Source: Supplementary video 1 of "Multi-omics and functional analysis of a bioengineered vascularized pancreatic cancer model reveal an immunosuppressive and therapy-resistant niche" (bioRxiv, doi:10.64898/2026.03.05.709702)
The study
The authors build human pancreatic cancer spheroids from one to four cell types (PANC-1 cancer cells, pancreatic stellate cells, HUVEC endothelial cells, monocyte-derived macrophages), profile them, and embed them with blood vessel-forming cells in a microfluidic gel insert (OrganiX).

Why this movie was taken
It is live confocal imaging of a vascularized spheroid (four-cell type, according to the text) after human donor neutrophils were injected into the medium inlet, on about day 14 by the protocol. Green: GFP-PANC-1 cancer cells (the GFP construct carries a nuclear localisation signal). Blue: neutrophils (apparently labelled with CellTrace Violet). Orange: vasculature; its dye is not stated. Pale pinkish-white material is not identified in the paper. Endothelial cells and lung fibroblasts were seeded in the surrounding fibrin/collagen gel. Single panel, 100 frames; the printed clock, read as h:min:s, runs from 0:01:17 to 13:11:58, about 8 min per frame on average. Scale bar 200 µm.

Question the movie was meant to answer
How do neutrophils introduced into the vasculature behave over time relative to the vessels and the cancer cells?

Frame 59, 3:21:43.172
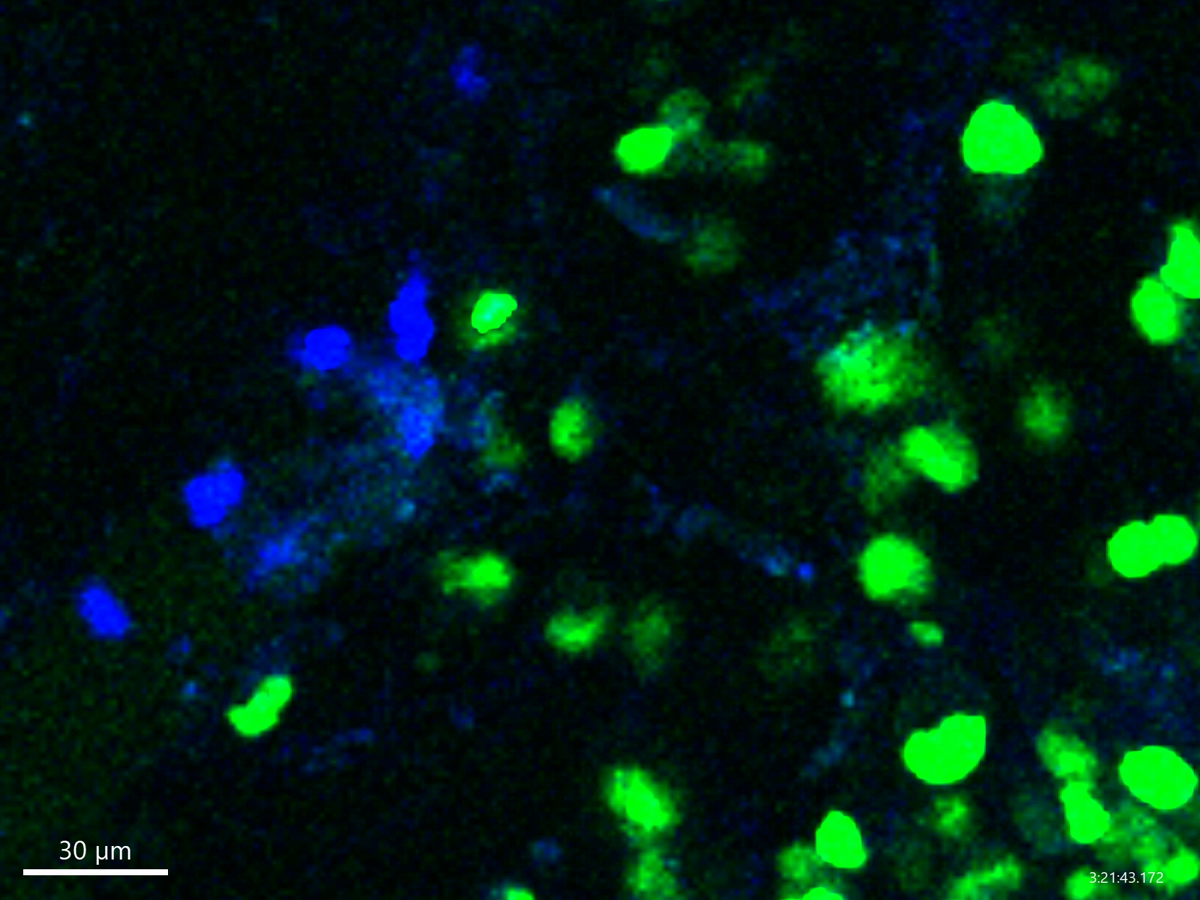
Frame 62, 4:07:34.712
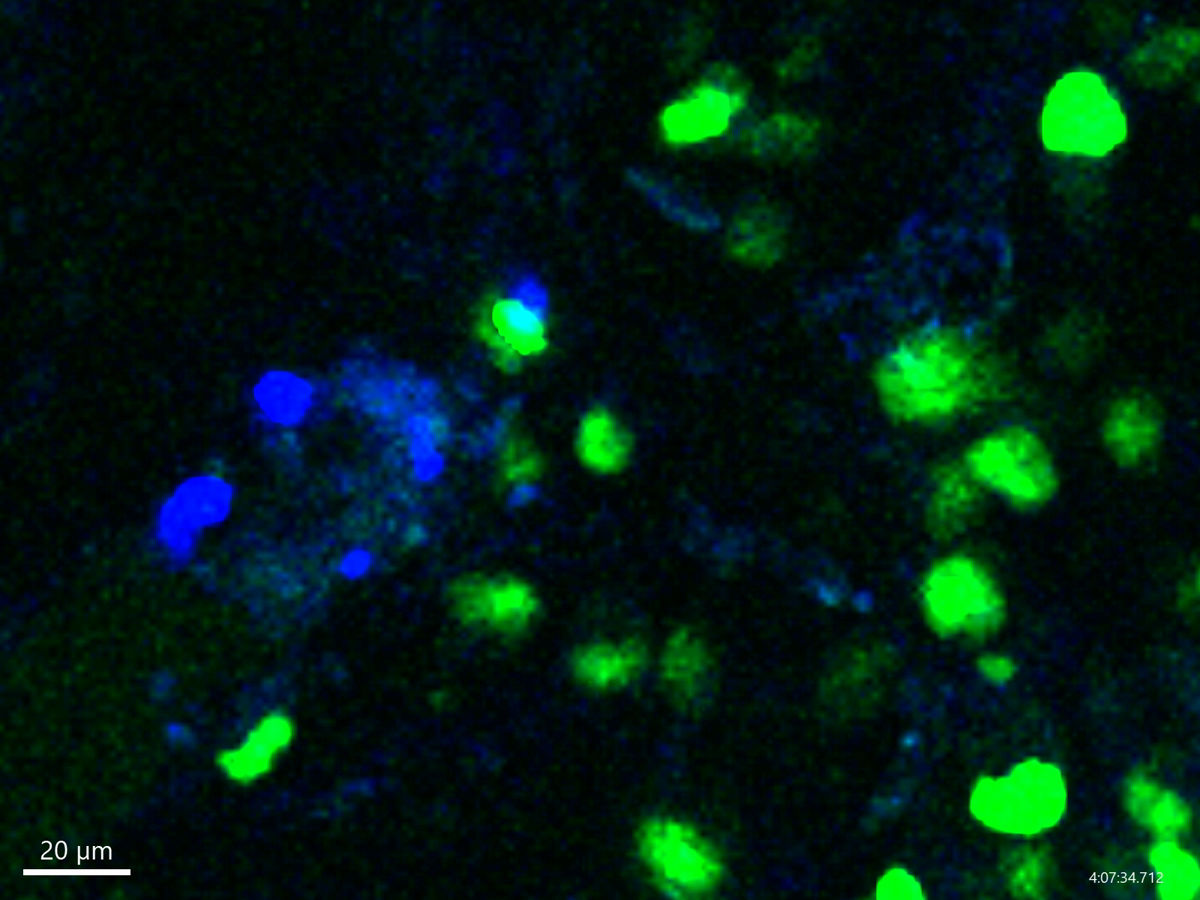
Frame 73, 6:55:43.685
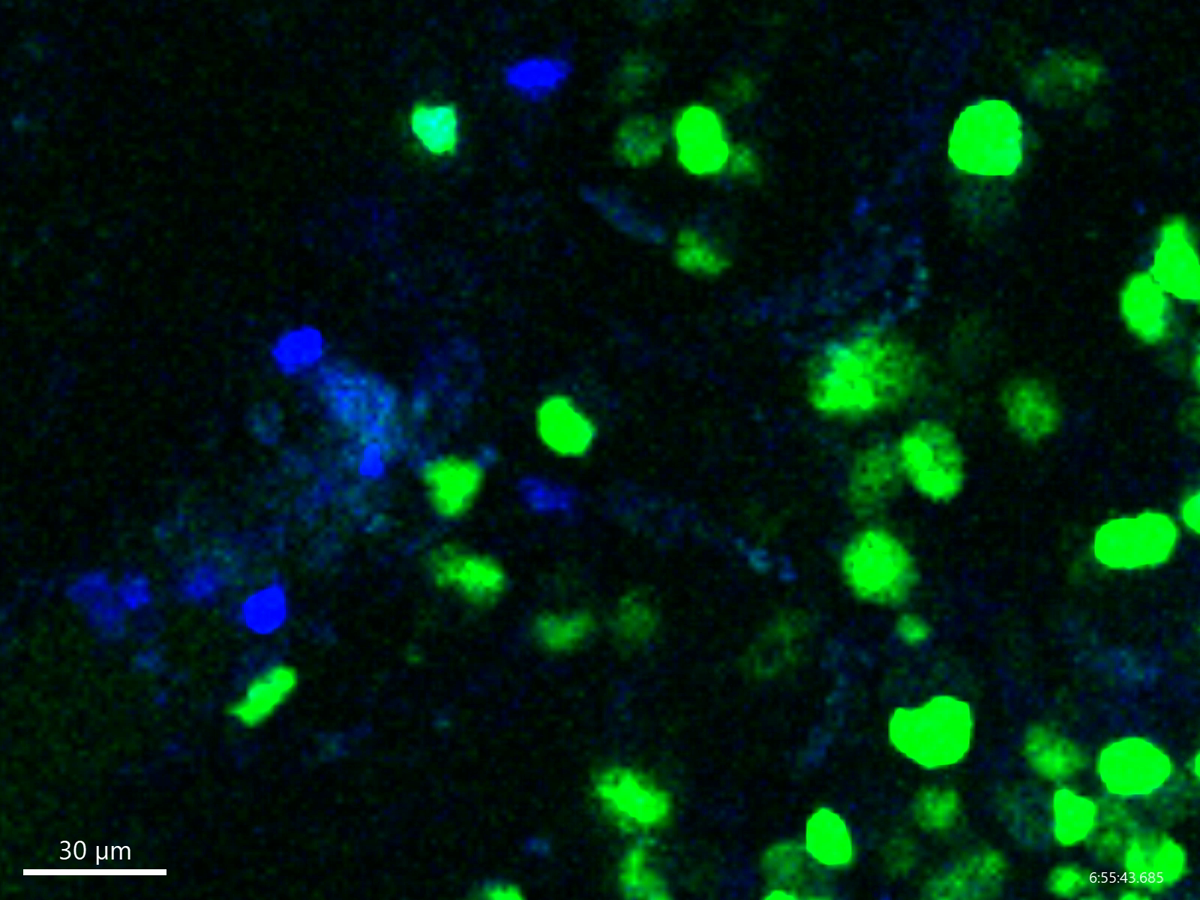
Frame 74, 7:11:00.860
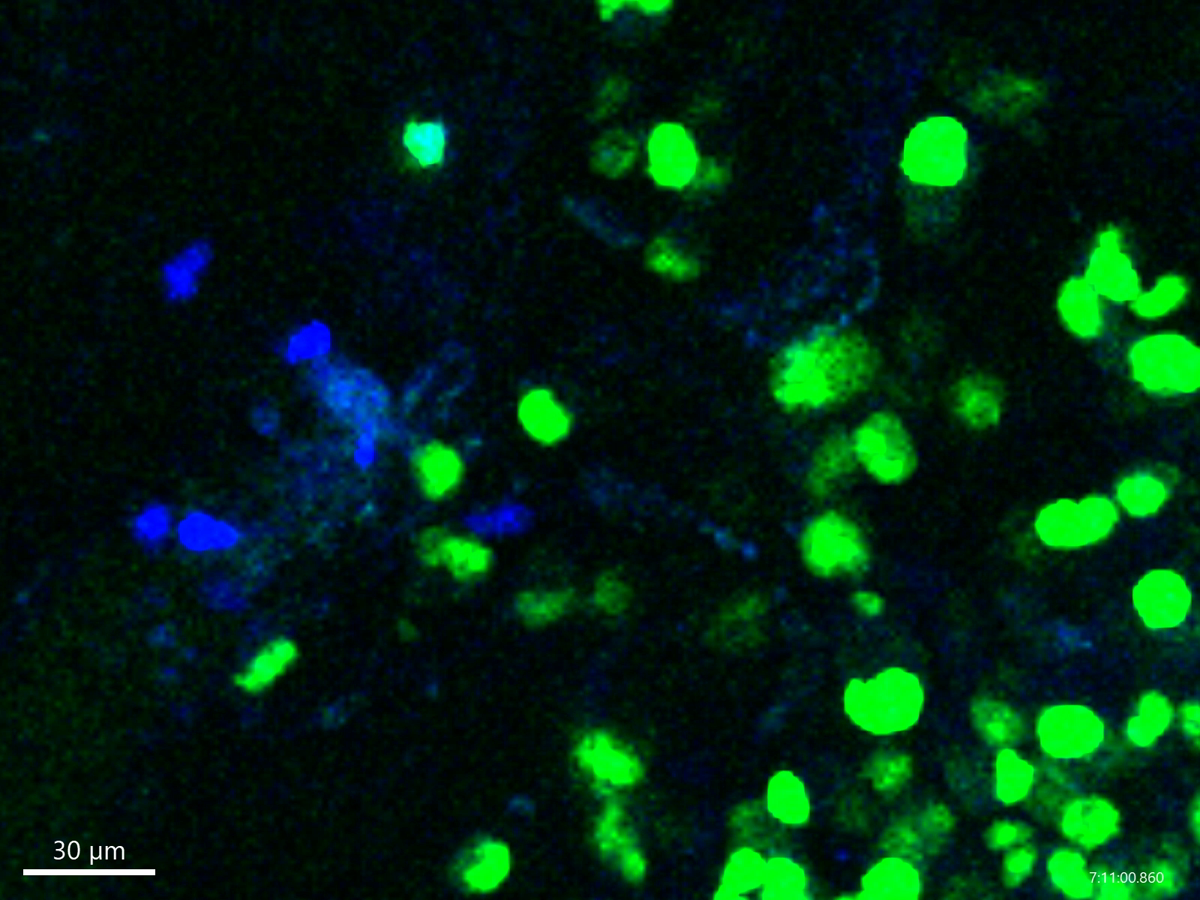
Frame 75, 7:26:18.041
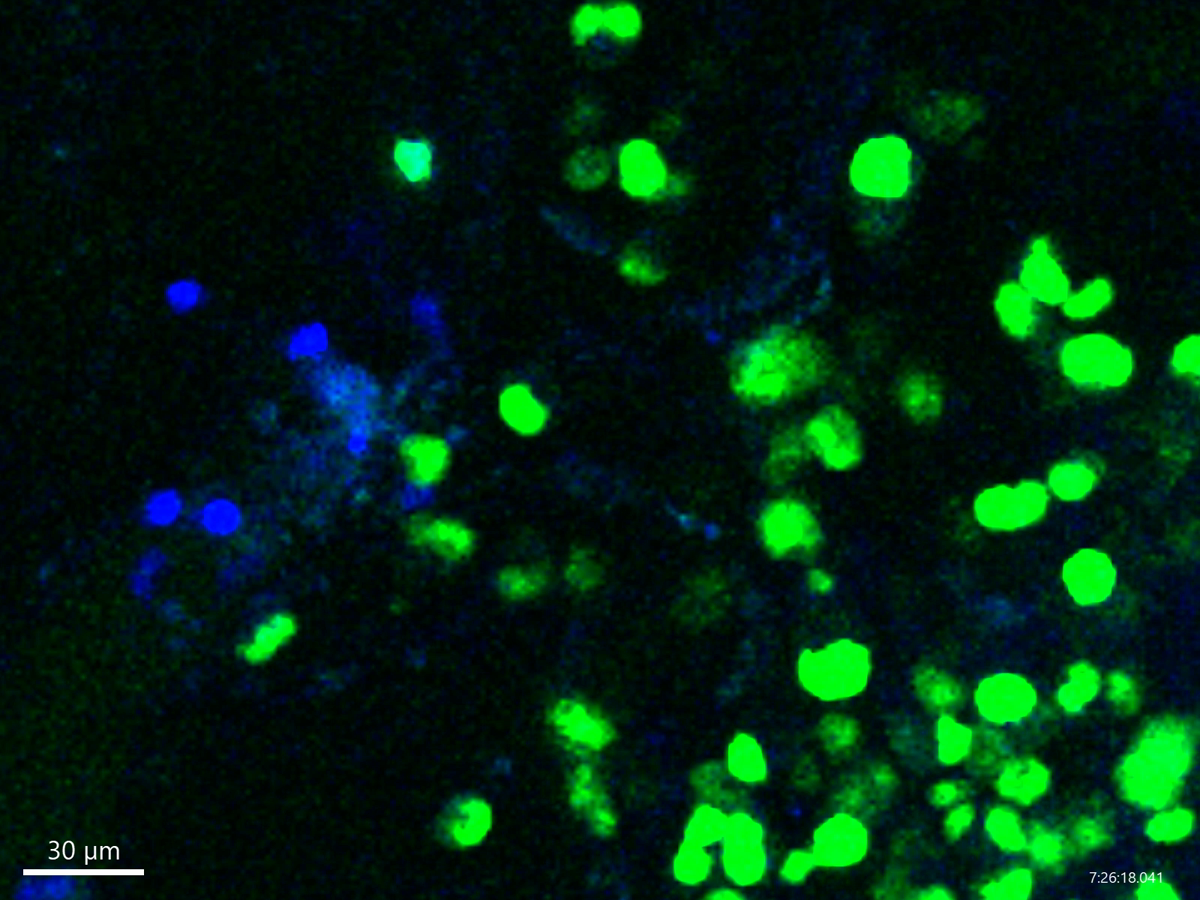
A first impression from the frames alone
A GFP-positive cell travels with a neutrophil at its edge, then stops as a compact body holding both signals. Seen: this cell was rounded and stayed put for the first hours. After a neutrophil abuts it at 4:07 it jumps and zigzags (nearly 80 µm of path, about 40 µm net by 5:24) while neighbouring nuclei hold still. Neutrophil signal adjoins it on changing sides. From 5:54 no separate neutrophil is visible; the cell has stopped, is compact, and neutrophil-channel signal overlaps much of its GFP. It is still a small double-signal body several frames later. Inference: this could be a dying cancer cell dragged by a neutrophil, GFP cargo inside a moving phagocyte (neutrophil or unlabelled macrophage), or a neutrophil taken into the GFP cell. The motion looks more like leukocyte crawling than PANC-1 migration. Weak points: a single cell, images about 15 min apart, no depth view, and the cell already carried signal in several channels before contact, so autofluorescence may explain part of the overlap.

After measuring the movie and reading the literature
One still tumour-cell body moves alongside neutrophils
In one event, a rounded, abnormal-looking green cancer-cell body that had sat still for hours moved about 40 µm in about 80 minutes with neutrophil signal at its edge and then stopped carrying both labels; this could be a neutrophil hauling and partly taking up a dying cell, but the cause was not tested and other contacts moved nothing.

This is one body in one movie. The observation holds; the cause is untested, and the one available test of a general contact effect went against it.

A rounded GFP-positive body just beyond the curved vessel's end stayed within 3.0 µm net from frame 51 to 61. At frame 62 a bright neutrophil touches it, the gap falling from 9.5 to 0.4 µm. By frame 67 it has covered 80.4 µm of path and 41.5 µm net, partly out and back, and from 70 to 80 it moves only 1.3 µm net. Four of five bright neighbours never step more than 1.1 µm and the fifth 5.6 µm, so the gel did not shift. Blue adjoins it on changing sides. Afterwards no separate neutrophil is near, blue inside the GFP outline is about threefold higher and GFP is roughly conserved.

Contact alone does not predict motion. In 3 of 3 usable contact frames other nuclei moved at most 0.9 µm, and in frames 7-19 a neutrophil already lay 1.0-3.0 µm from this body without its leaving the tip. Either this body was loose by hour four, or something other than contact moved it.

The body was abnormal from the start, saturating orange over an area larger than its bright GFP core. It may be a dying cell that took up vessel dye, or a dye-laden phagocyte holding a cancer nucleus. Before contact it carried a blue bar matching its brightest GFP, so some overlap is bleed-through or autofluorescence. The larger rise comes at contact, but final blue is well below a free neutrophil's and there is no depth view, so engulfment is not shown.

I favour a dying cell pushed, hauled or partly taken up by neutrophils (about 40%), over a crawling phagocyte with GFP cargo (25%), a loose corpse moved by traffic or flow (20%), an identity switch or label artefact (10%) and a neutrophil inside a living cell (5%). Some frames repeat with different clocks, and orange is not displayed after frame 50.

The paper says neutrophils gather around intravascular cancer cells and appear to aid dissemination. Figure 5I shows a neutrophil cluster in what looks like another field; Figure 6G has no neutrophils. Neither shows this displacement. Zebrafish imaging already shows neutrophils contacting and nibbling transformed cells. What is new is a single event, useful as a caution that a moving GFP body beside a neutrophil need not be a disseminating cell. A death dye, membrane labels and 1-2 min z-stacks, with and without neutrophils, would decide.

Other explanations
1. GFP cargo in an unlabelled phagocyte (e.g. spheroid macrophage) that starts crawling: about 25%. For: orange body larger than its strong-GFP core; macrophages in the spheroid; contact is not needed, which fits a check. Against: still for about 4 h; orange not followable after 50.
2. Loose dead body displaced by flow or cell traffic along a hazy orange track: about 20%. For: final site had faint orange (74-96 vs field median 16) and neutrophils use this area; a loose body would move when fixed nuclei do not. Against: frames 64-65 lie off orange (8-16) and the path reverses.
3. Neutrophil inside a living cancer cell: about 5%. For: late blue and GFP centroids 0.2-0.6 µm apart. Against: abnormal beforehand, low blue, no depth.
4. Identity switch or label artefact for the whole event: about 10%. For: 27 µm gap between images; blue bar matching the brightest GFP before contact and other double-signal GFP bodies show that overlap alone is not specific. Against: similar GFP total, no second candidate. Gel shift is excluded by still neighbours.

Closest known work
Nearest: PMC3001901 (opened, passages read), zebrafish live imaging: neutrophils contact, tether to and bite fragments from transformed cells; macrophages engulf whole ones; a leukocyte may be dragged back by a tether. Same: contact and uptake of tumour-cell material. Differs: whole GFP body displaced tens of µm in a vascularised human gel. That macrophages took whole cells and neutrophils fragments weakens whole-cell uptake by a neutrophil here.
PMC10851599 (review, opened, passages read): neutrophil-tumour clusters, including a human microvasculature chip study (Chen 2018, not opened). Same: contact in engineered vessels. Differs: no carrying in the passages read.
PMC1716176 (abstract only): neutrophils clearing apoptotic cells in lung.
Left as new: only the single displacement event. Searches for leukocytes dragging tumour cells gave no direct match but were title/abstract searches.

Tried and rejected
The stronger title of my first draft, that contact sets the body moving, was dropped after a check: 0 of 3 other contact frames led to motion and this body had an earlier near-contact. Gel shift: rejected. First automatic track followed a neighbour after frame 62 and was discarded. All-object nearest-neighbour test had many steps >8 µm, probably from dim objects crossing threshold; replaced by bright-nucleus tracks. Early-frame registration in a check was poor (prediction error up to 22 µm), so early gaps are used but not early displacements.

